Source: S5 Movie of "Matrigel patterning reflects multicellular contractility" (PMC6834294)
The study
The authors seed different cultured cell types (endothelial, fibroblast, epithelial carcinoma) on a layer of Matrigel, a soft extracellular matrix gel, film them by time-lapse microscopy, and compare the recordings with a computational model of cell and gel mechanics. This type of culture is widely used as an assay for endothelial cells.

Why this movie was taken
It is one of a set of basic recordings of untreated cells on Matrigel, here primary human umbilical vein endothelial cells (HUVEC), seeded at 140 cells/mm2, a much lower density than in most of the other recordings (1600 cells/mm2). Single panel, phase contrast, 10x objective, no fluorescent marker; grey levels show cells and also visible texture in the gel. The methods state one image every 10 min; the movie has 144 frames covering about 24 h. The clock printed at bottom right is in hours (0 h to 23 h). Scale bar 100 µm.

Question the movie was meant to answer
How do the arrangement and shape of the cells, and the gel around them, change over a day, if at all?

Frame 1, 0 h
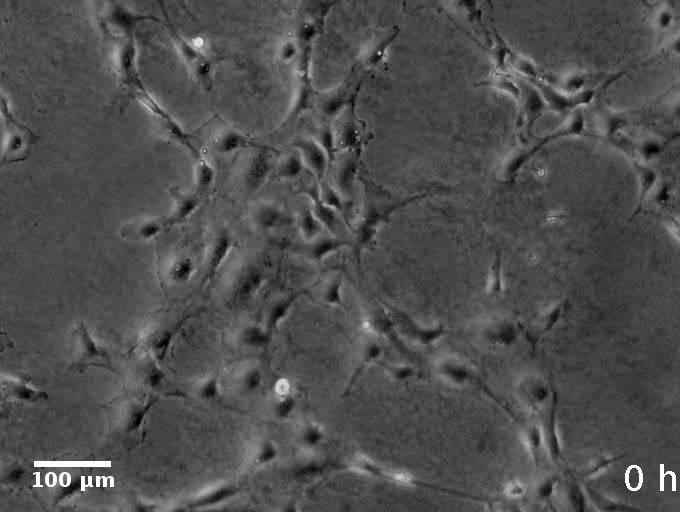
HUVECs are sitting on Matrigel, a soft basement-membrane gel rich in laminin and collagen IV. Endothelial cells grip such a matrix through integrins and pull on it with actomyosin. On a compliant gel, that pull can displace the matrix, so neighbours may sense one another through strained gel as well as by touch, VE-cadherin junctions or soluble signals. In dense cultures these forces typically gather cells into cords around empty meshes. This recording asks what untreated cells do over a day when sparse, with fewer cells to pull together and wider gaps to bridge.

The cells are already attached and polarised at clock 0 h, so filming probably began well after seeding. Many are spindle-shaped or send out thin processes, and several lie end to end in chains bordering cell-free gel. This is a loose, incomplete network. In the central patch, cells stay broader and flatter, with thin lamellae around dark cell bodies, and are crowded side by side rather than compacted into a cord. A few round, phase-bright cells are weakly attached, dividing or dying; one frame cannot say which. Faint gel texture is visible between cells, but whether they are moving the gel needs later frames.

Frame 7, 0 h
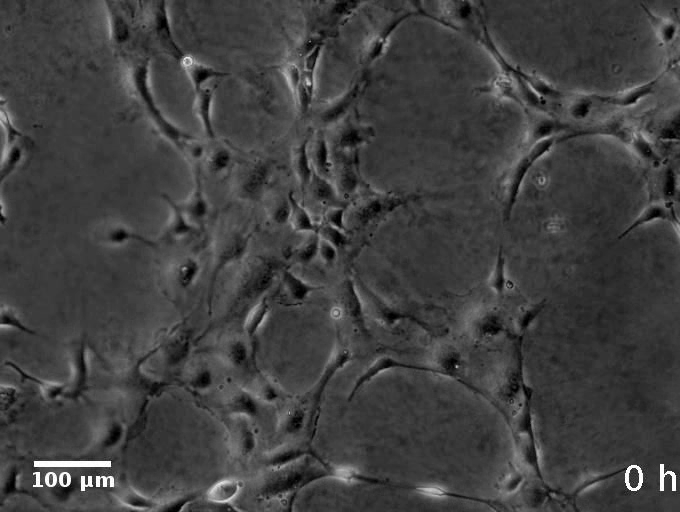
Over about an hour (still 0 h on the clock), the HUVECs turn their loose chains into closed meshes by reaching around the gaps. Below the crowded patch, a cell sends a thin process along the lower edge of a cell-free area, while one on the far side stretches to meet it, completing a nearly continuous rim. Elsewhere, cells elongate into concave arcs, the shape expected when actomyosin tension runs along cells anchored at their ends. The gel moves as well: allowing for a field shift in the first 20 minutes, its texture beside the right-hand cells is drawn roughly 20 µm toward them, while gel about 100 µm farther out stays put. Sparse seeding therefore does not prevent network formation or matrix pulling here; spreading and long processes probably bridge the gaps, and gel strain could help guide them.

The round cell near this rim flattens and narrows against its neighbour, so it was viable and re-attaching or finishing mitosis, not dying. In the crowded patch, another cell rounds up and within about 20 minutes leaves two small bodies side by side, probably a division. A third is rounding near the lower edge, fate unknown.

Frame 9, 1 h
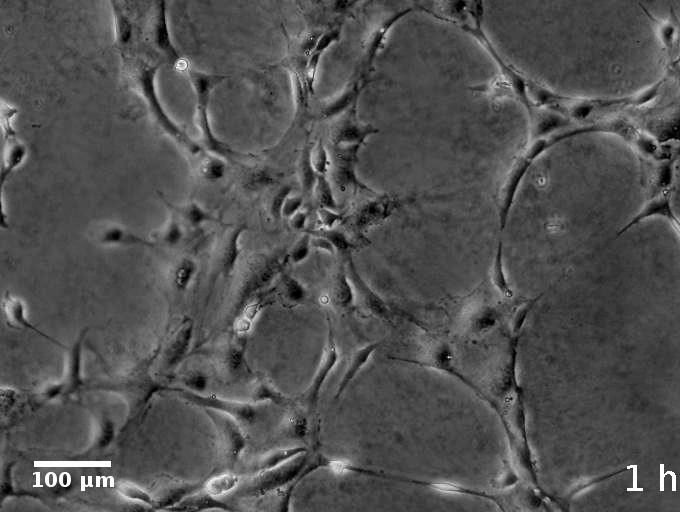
The HUVECs are remodelling the network by making some links and losing others. At the lower left, one cell stretches into a tapered strand that reaches a neighbouring junction. On the right, two facing tips nearly close their gap, and a cell at the left edge reaches a long process toward its neighbour. Sharper focus may exaggerate the finest of these. Yet the arched cell beside the central mesh loses its link to the broad cells on its right. It straightens into a separate spindle while a thin process remains on their side, as expected if tension exceeded the strength of the contact, though active retraction would look similar.

On the left rim of that mesh, a narrow cell becomes two bright, lobed bodies, either dividing or blebbing. It is a spindle that already lined the rim, higher up than the round cell that flattened, so that cell still counts as viable. The rounded cell near the lower edge is now two-lobed, probably in cytokinesis. Gel texture beside the right-hand cells creeps another 3-6 µm toward them in these 20 minutes, so the cells keep pulling on the matrix.

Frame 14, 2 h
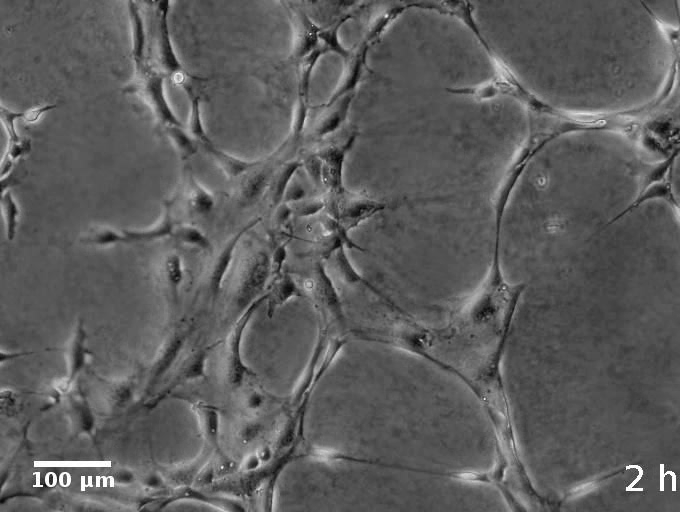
The HUVECs are repairing and tightening the network. The spindle that broke away beside the central mesh regains contact with the broad cells on its right within about 10 minutes. Its lower end then reaches the junction below, and it draws alongside the neighbouring cell into a paired strand. A surviving process probably made rejoining easy, so the earlier break was a brief exchange of partners. On the right, the two facing tips now form one continuous thin strand, and the broad cells beneath narrow into a concave, web-like node, consistent with actomyosin tension spreading through joined cells.

The two-lobed cell or pair on the left rim flattens into a slender arc along the mesh, so it was viable, though blebbing and division remain unresolved. Near the lower edge, another cell rounds up, shows a dark midline band resembling a metaphase plate, and splits into two. Outside the right-hand cells, gel texture is drawn about 10 µm toward them in 50 minutes, while gel about 100 µm away does not move. Round, out-of-focus debris in the right-hand mesh also stays put, so it probably lies outside the moving gel layer.

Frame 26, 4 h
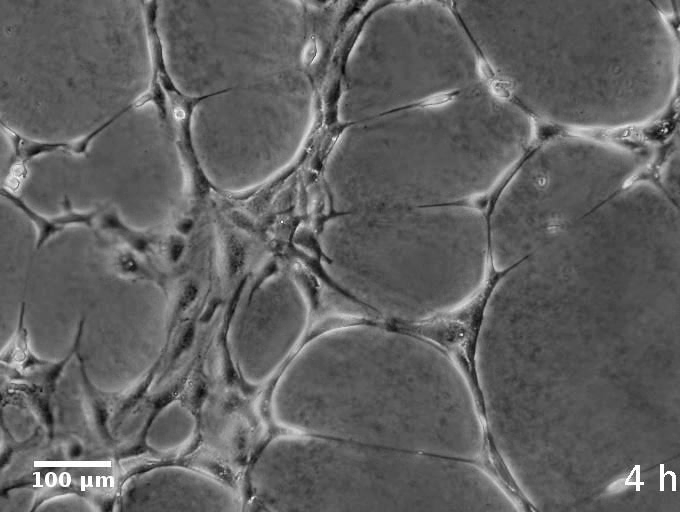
The HUVECs are coarsening and subdividing the network at once. Paired cords at the upper left and top centre zip together, closing the small gaps between them. The web-like node on the right contracts into a compact triangle, and the small lower-left mesh shrinks. Actomyosin pull and growing cell-cell contact probably drive this, favouring fewer, thicker cords. The broad cells of the central patch draw inward more slowly and stay partly flat.

New bridges form as well. A cell leaning off the upper right cord extends a process across the mesh and touches the central cord by about 3 h, splitting the mesh. Cells at the left edge also link to the upper left cord. Further down, processes from opposite walls point at each other along a faint streak already visible in the gel at 2 h. The matrix is certainly being strained: gel outside the right cord moves about 20 µm toward it in two hours, and gel inside the right-central mesh moves 35-40 µm toward the patch. The streak could therefore be strained matrix guiding the processes, though a very thin process would look similar.

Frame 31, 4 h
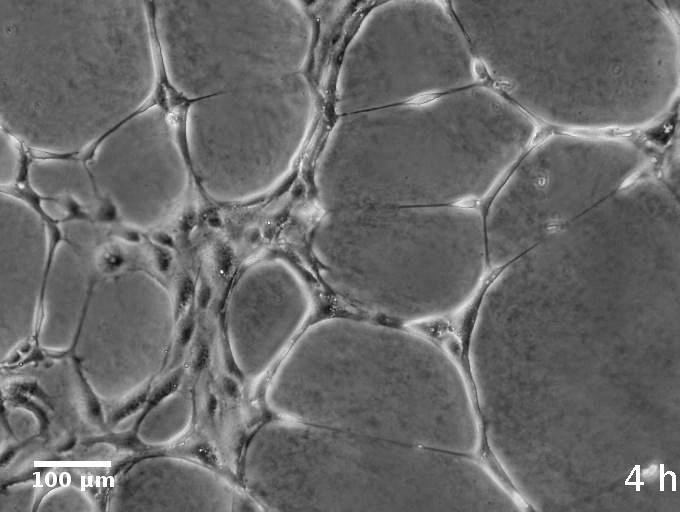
The HUVECs are dividing their large meshes by joining processes that face each other across open gel. At the left edge, a cell and an upward-pointing tip below it, aligned along a faint streak, meet within about 30 minutes and become a taut cord. A second tip beside it gains a thin link to the central patch. On the right, two distant tips close their gap into one nearly straight strand. Such aim before contact suggests guidance by strained gel, though very fine processes could already span the streaks. The gel itself shifts a further 6-8 µm toward the patch in 50 minutes, both outside the right cord and in the right-central mesh, so strain is building while these links form.

Pairing does not guarantee joining: across the right-central mesh, one process lengthens while its partner withdraws, leaving only the faint streak between the tip and the far wall.

In the central patch, cells slide past one another and align lengthwise, while a process projecting into the inner mesh is drawn into its rim. Cell rearrangement and tension are probably converting this sheet into a thick cord.

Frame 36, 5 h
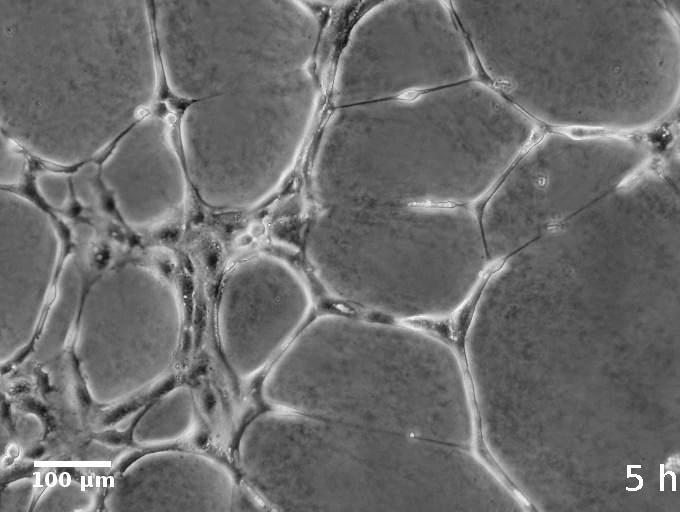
The HUVECs are turning the central patch into a thick cord: cells beside the large left mesh draw into parallel, end-to-end files and the patch narrows. This supports rearrangement under lengthwise tension. At the lower left, the bridge joining the taut left-edge cord to its neighbour thins and gives way, while both cords thicken as cell bodies move into or along them. Tension, active retraction or both could break it.

Across the right-central mesh, the reaching process stops advancing. Within about 10 minutes its tip retreats some 15-20 µm and its shaft thickens, probably as the cell body slides forward or adhesions slip. Yet the wall at its base stays kinked toward the process, even slightly more sharply, as expected if the process still pulls on the gel ahead, where a streak remains. An invisible fine process could do the same.

Above the inner mesh, a cluster of round, bright bodies appears, from division, blebbing or death.

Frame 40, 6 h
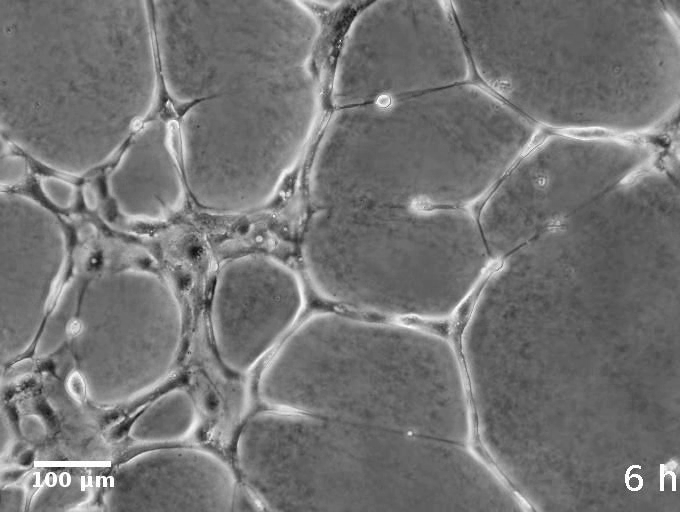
The HUVECs along several thin cords are rounding up while holding their places in the network through fine threads. On the left wall of the large lower-left mesh, one cell balls up within about 10 minutes. The cell below contracts into a smooth oval some 20 minutes later, leaving a thread-like cord, so the thickening I noted there was brief. The spindle on the upper right bridge and the tip of the stalled right-central process also round. Entry into mitosis, loss of adhesion or early death could explain this; no division is visible yet. The threads are probably retraction fibres or neighbours' processes.

The central patch keeps compacting: its parallel files merge as cell bodies gather toward the upper node, and the paired strands at top centre fuse. Right-hand junctions shift several micrometres toward this centre, and the gel beside the right cord moves with them by about 3 µm, consistent with inward tension carried into the matrix. The bright cluster above the inner mesh largely disappears, leaving a few small bodies, so widespread death there is less likely.

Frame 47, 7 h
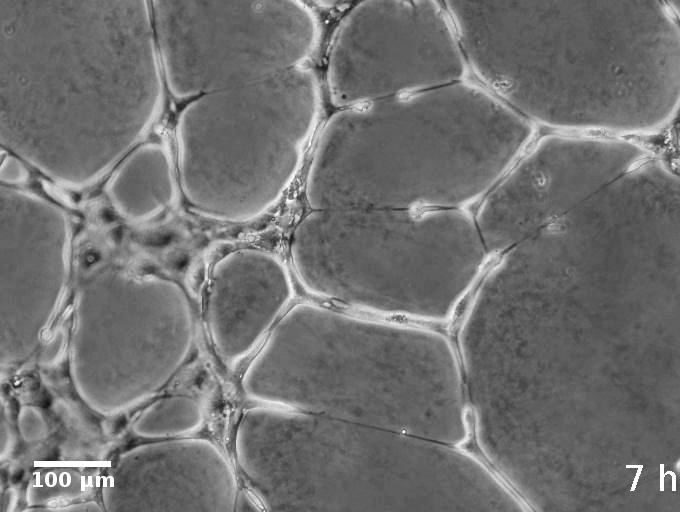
The HUVECs are dividing within the network without breaking it, which largely explains the earlier rounding. On the left wall of the lower-left mesh, the smooth oval cell splits into two round bodies, and within about 20 minutes both have flattened into the wall; its rounded neighbour above respreads too. The ball on the upper right bridge elongates, and two bodies end up spaced along the strand, probably daughters. The rounded tip of the right-central process has not changed, so its state is unresolved.

Tension and adhesion keep coarsening the left side: small gaps in the cords above the patch close, and that mesh wall zips alongside the left-edge cord. The inner mesh slides bodily toward the patch, its right-hand junction moving about 20 µm inward with hardly any change in its width.

Fine straight threads now cross from the stalled process to the far wall, and from the upper left junction to a cone pulled out from the central cord. A focus shift sharpens them, so they may not be new. They favour very thin processes over gel strain alone, although gel drawn into line by traction could look similar.

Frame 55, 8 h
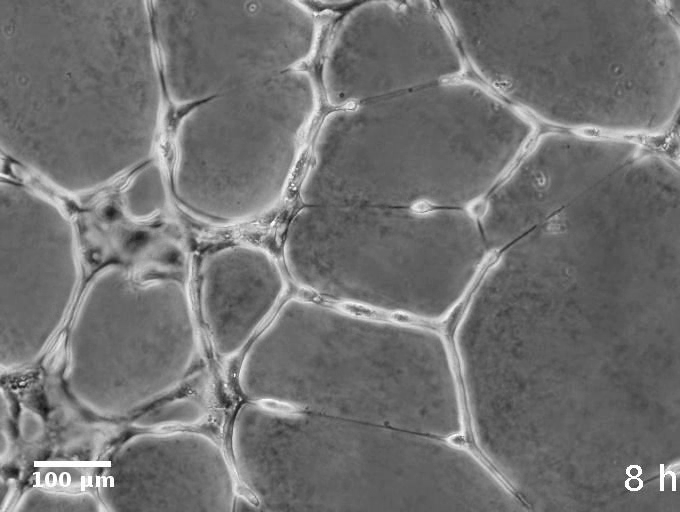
The HUVECs are clearing cell bodies from thin bridges while cables nearer the patch thicken. The two probable daughters on the upper right bridge separate: one moves about 60 µm and merges with the right junction within roughly 40 minutes, while the other nears the central cord. The fine thread between them could be a trailing process, a retraction fibre or aligned matrix.

The right-central cell shrinks its shaft into an oval, threaded body, and the wall cell at its base rounds up and stays round. Two hours without visible division make ordinary mitosis less likely for the oval cell; poor adhesion is possible. By contrast, a cell on the inner mesh's right wall balls up and respreads within about 20 minutes.

On the left, the inner mesh's ragged wall becomes a straight cable continuous with the cord above, and small gaps around the patch shrink, probably through tension and cell–cell adhesion. The patch's remaining cells stay crowded, so its conversion to cord is incomplete. The gel keeps following: texture beside the right cord and in the mesh below it moves about 5 µm toward the patch.

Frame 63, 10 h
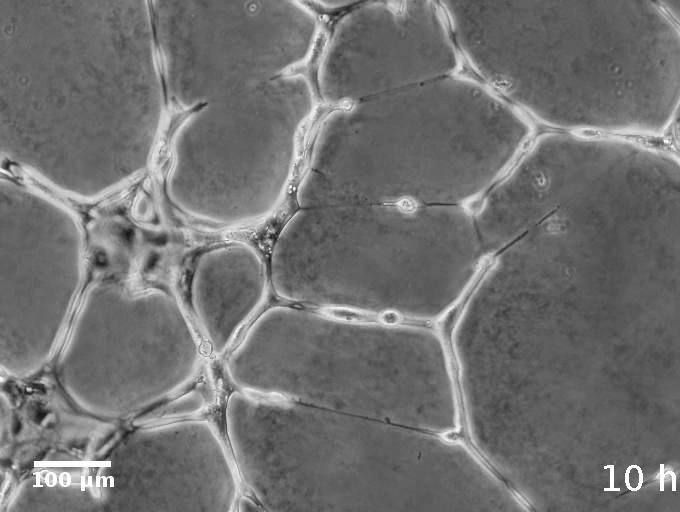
The HUVECs keep contracting the network toward the patch and its lower node. The patch narrows, the gaps within it and in the lower-left cluster shrink, and the inner mesh's right junction is drawn about 20 µm inward. Cords at the node beneath merge, consistent with actomyosin tension and strengthening cell–cell contact.

One cell at this node probably dies: it balls up, turns granular and blebbed, then within about 40 minutes only a thin-walled, empty-looking vesicle remains. The cords there stay joined. A round neighbour beside it flattens into the adjoining strand, so it survives.

Across the upper left gap, one process retracts while the opposing cone lengthens by about 25 µm along the same faint line. On the far right, the fine thread fades beyond the dark process, whose tip does not recoil, suggesting continued anchorage or a loss of focus. The right-central cell, still rounded, slides about 20 µm along its thread, actively or pulled.

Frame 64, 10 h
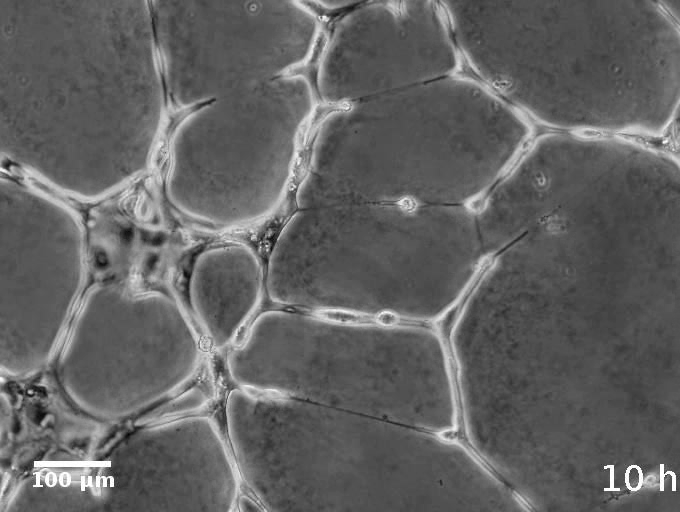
The HUVECs are losing fine distal links while the main cords keep drawing inward. On the far right, the outer part of the dark process breaks into a row of dots along its old course, and the stump toward the cell keeps its length. The dot at the far end stays in place, so the tip may remain anchored while the shaft fragments. Fragmentation in place fits a thin process or retraction fibre losing support better than elastic recoil, and aligned matrix alone would not be expected to bead this way.

Across the upper left gap, the left process reverses its retraction and extends roughly 12 µm toward the opposing cone, though the faint line between them is hard to see. It could have broken or left focus, and the image also dims here, so guidance is unresolved.

The inner mesh's right junction shifts inward again, by nearly 10 µm. On the wall below it, a cell contracts into a blunt oval and leaves only a thin attachment to the lower node, through tension, rounding or local detachment. The empty-looking vesicle persists there. The right-central cell looks smaller and more granular, possibly deteriorating.

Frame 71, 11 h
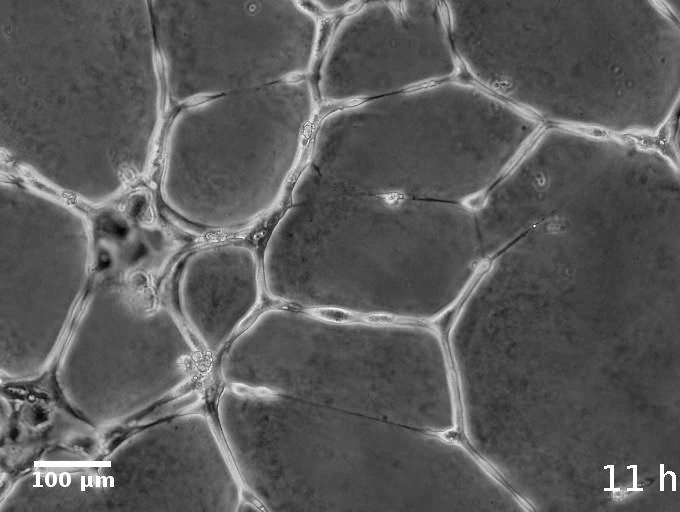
The HUVECs are restoring several links while cells in the crowded nodes deteriorate. Across the upper left gap, the two facing processes meet after about half an hour, and a cell body moves out along the new strand. They join along the earlier faint line, favouring guidance by a persisting fibre or aligned matrix. A cell also spreads along the upper right bridge, so "losing fine distal links" was too one-sided. The dark far-right process is not among the restored links: its stump does not lengthen, its outer line thins and frays, and a bright bead slides about 15 µm along it toward the cell, as material in a failing process or retraction fibre might.

On the inner mesh's right wall, the blunt cell balls up, withdraws from the lower node, then respreads into a continuous cable: reversible rounding, not loss. The right-central cell elongates briefly, suggesting it is still viable, but its thread to the central cord largely fades.

At the lower node, the lone vesicle gives way to a growing, blebbed cluster, and vesicles swell at the patch's lower edge. More cells are probably dying or being squeezed out by crowding, yet the cords hold.

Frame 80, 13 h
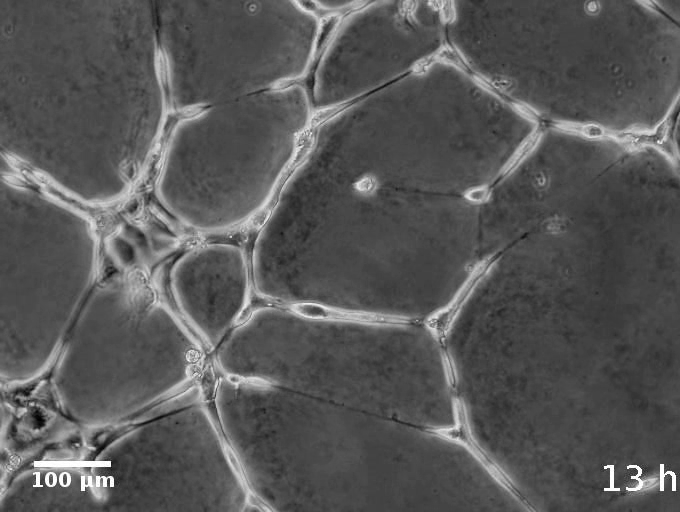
The HUVECs keep pulling the network inward while cell bodies leave thin bridges for junctions. The inner mesh's right wall and both its junctions move about 15 µm toward the patch, and a cell on the cord leading right slides about 35 µm the same way. Not every junction heads for the patch: the upper right junction shifts roughly 25 µm sideways, up along the cord above it. Late on, the cell that had spread along its bridge gathers beside it and leaves a straight, thin link.

The central patch opens into separate struts around small gaps, so its cells are probably bundling, though sharper focus contributes. Fine lines now fan into the gel from its lower edge. They could be gel wrinkled by traction, or retraction fibres.

The right-central cell balls up, moves about 35 µm toward the central cord and largely loses contact with its thread. It stays round for over an hour, so its brief elongation was not recovery. At the lower node, the blebbed cluster shrinks to two small bodies without breaking the cords, probably as dying cells fragment or are shed.

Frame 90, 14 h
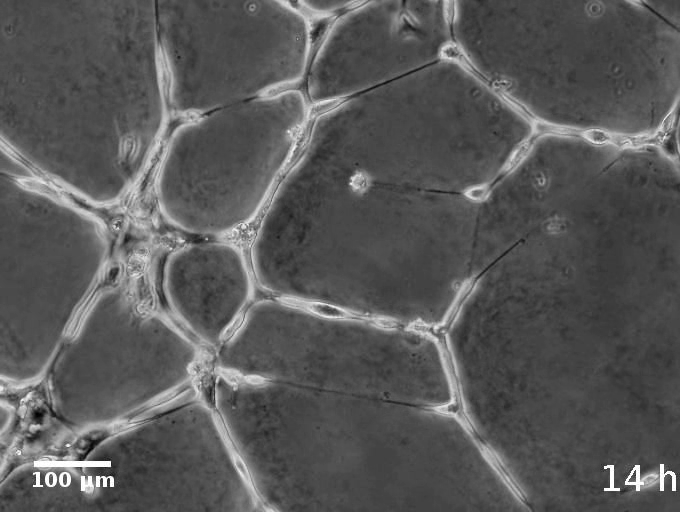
The HUVECs are collapsing the central patch into a compact node. The gaps between its struts close, its left edge moves about 25 µm inward, and the fine lines below it recede, so the opening I described was a passing stage. Actomyosin tension and growing cell-cell contact are the likely cause.

Tension also reshapes the far side. The lower right junction slides about 30 µm up along its cord, and the thin link from the lower node sweeps sideways with the speck on it. The gel beside and below the link moves the same way, by 20-25 µm near its right end and about 10-15 µm farther along, so the link is probably riding on displaced gel rather than slipping over it.

Cell damage appears to be rising. A granular, blebbed cell appears in the patch, vesicles appear suddenly at the inner mesh's upper right junction, and the lower node's two bodies become a granular mass, yet the cords hold. The right-central cell turns knobbly and blebbed, probably dying; its visible thread suggests I overstated its loss of contact. At the right junction, a cell stays round for about an hour, then becomes irregular, fate unclear.

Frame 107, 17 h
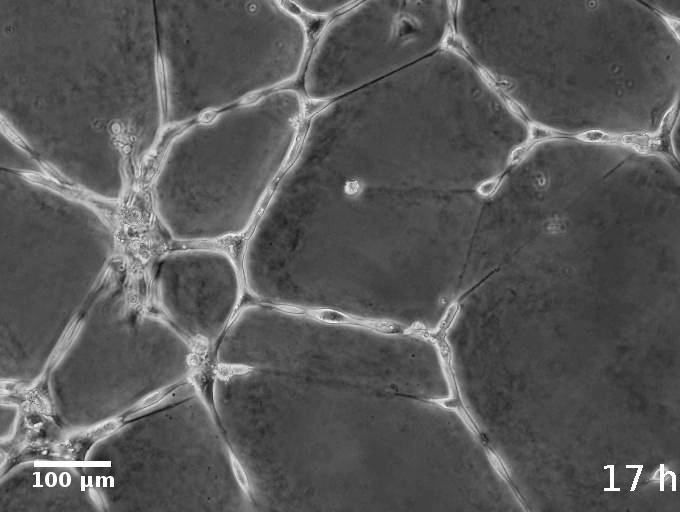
The HUVECs are packing the central patch into a dense column while isolated links fail. The patch's left edge draws inward, and the inner mesh's lower right junction shifts about 15 µm toward it, consistent with continuing actomyosin tension. Granular, vesicle-like bodies accumulate in the column, suggesting damage or extrusion under crowding. Above it, a blurred projection breaks up late into a string of round bodies, probably a blebbing cell or process outside the focal plane. The cords still hold. At the inner mesh's upper right junction, however, the vesicles clear to leave a smooth web, so damage there was not lasting.

The thin link from the lower node fades midway, leaving a stump at the lower right junction, which barely recoils, so it probably carried little load. The dark far-right process retracts by roughly 45 µm, while the right-central cell shrinks to a small ball, probably dying. Conversely, cell bodies thicken the rejoined upper left bridge, so links that recruit cells seem to persist.

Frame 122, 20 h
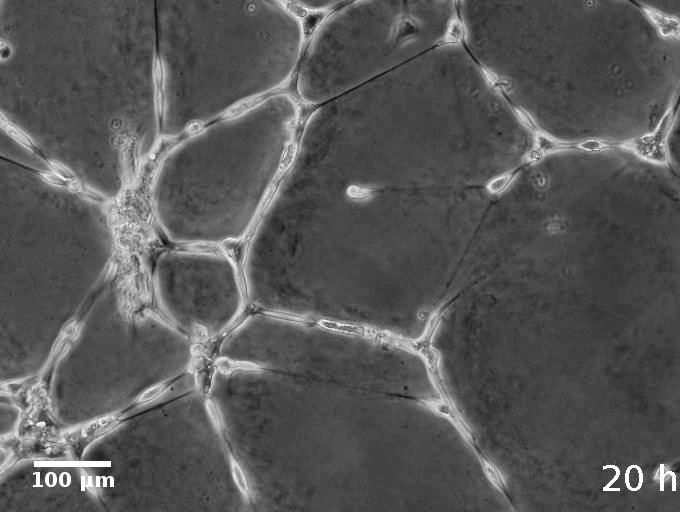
The HUVECs break and repair a main cord, the one running right from the inner mesh. At about 18 h a cell within it pulls back to a blunt end. It leaves a gap over a faint dark track, facing a granular, blebbed neighbour. Tension, or adhesion failing beside that damaged cell, could explain the break. The cell then sends a pointed tip along the track and regains contact within about an hour, so residual fibres or aligned matrix probably guide repair. At rupture the right junction and the gel beside it spring outward together by only about 6 µm. As the gap closes, both are drawn about 20 µm inward. The recoil shows that the cord carried some tension into the gel; its small size fits matrix deformed largely irreversibly, as reported for HUVECs on Matrigel (PMC6327038), or load shared with other cords.

The central column packs tighter and stays granular, while the far-right junction gathers into a compact, granular node. Across the lower gap, processes from both sides lengthen slightly along a faint line, so that link may not be wholly lost.

The right-central cell elongates into a teardrop along its thread, so "probably dying" was premature.

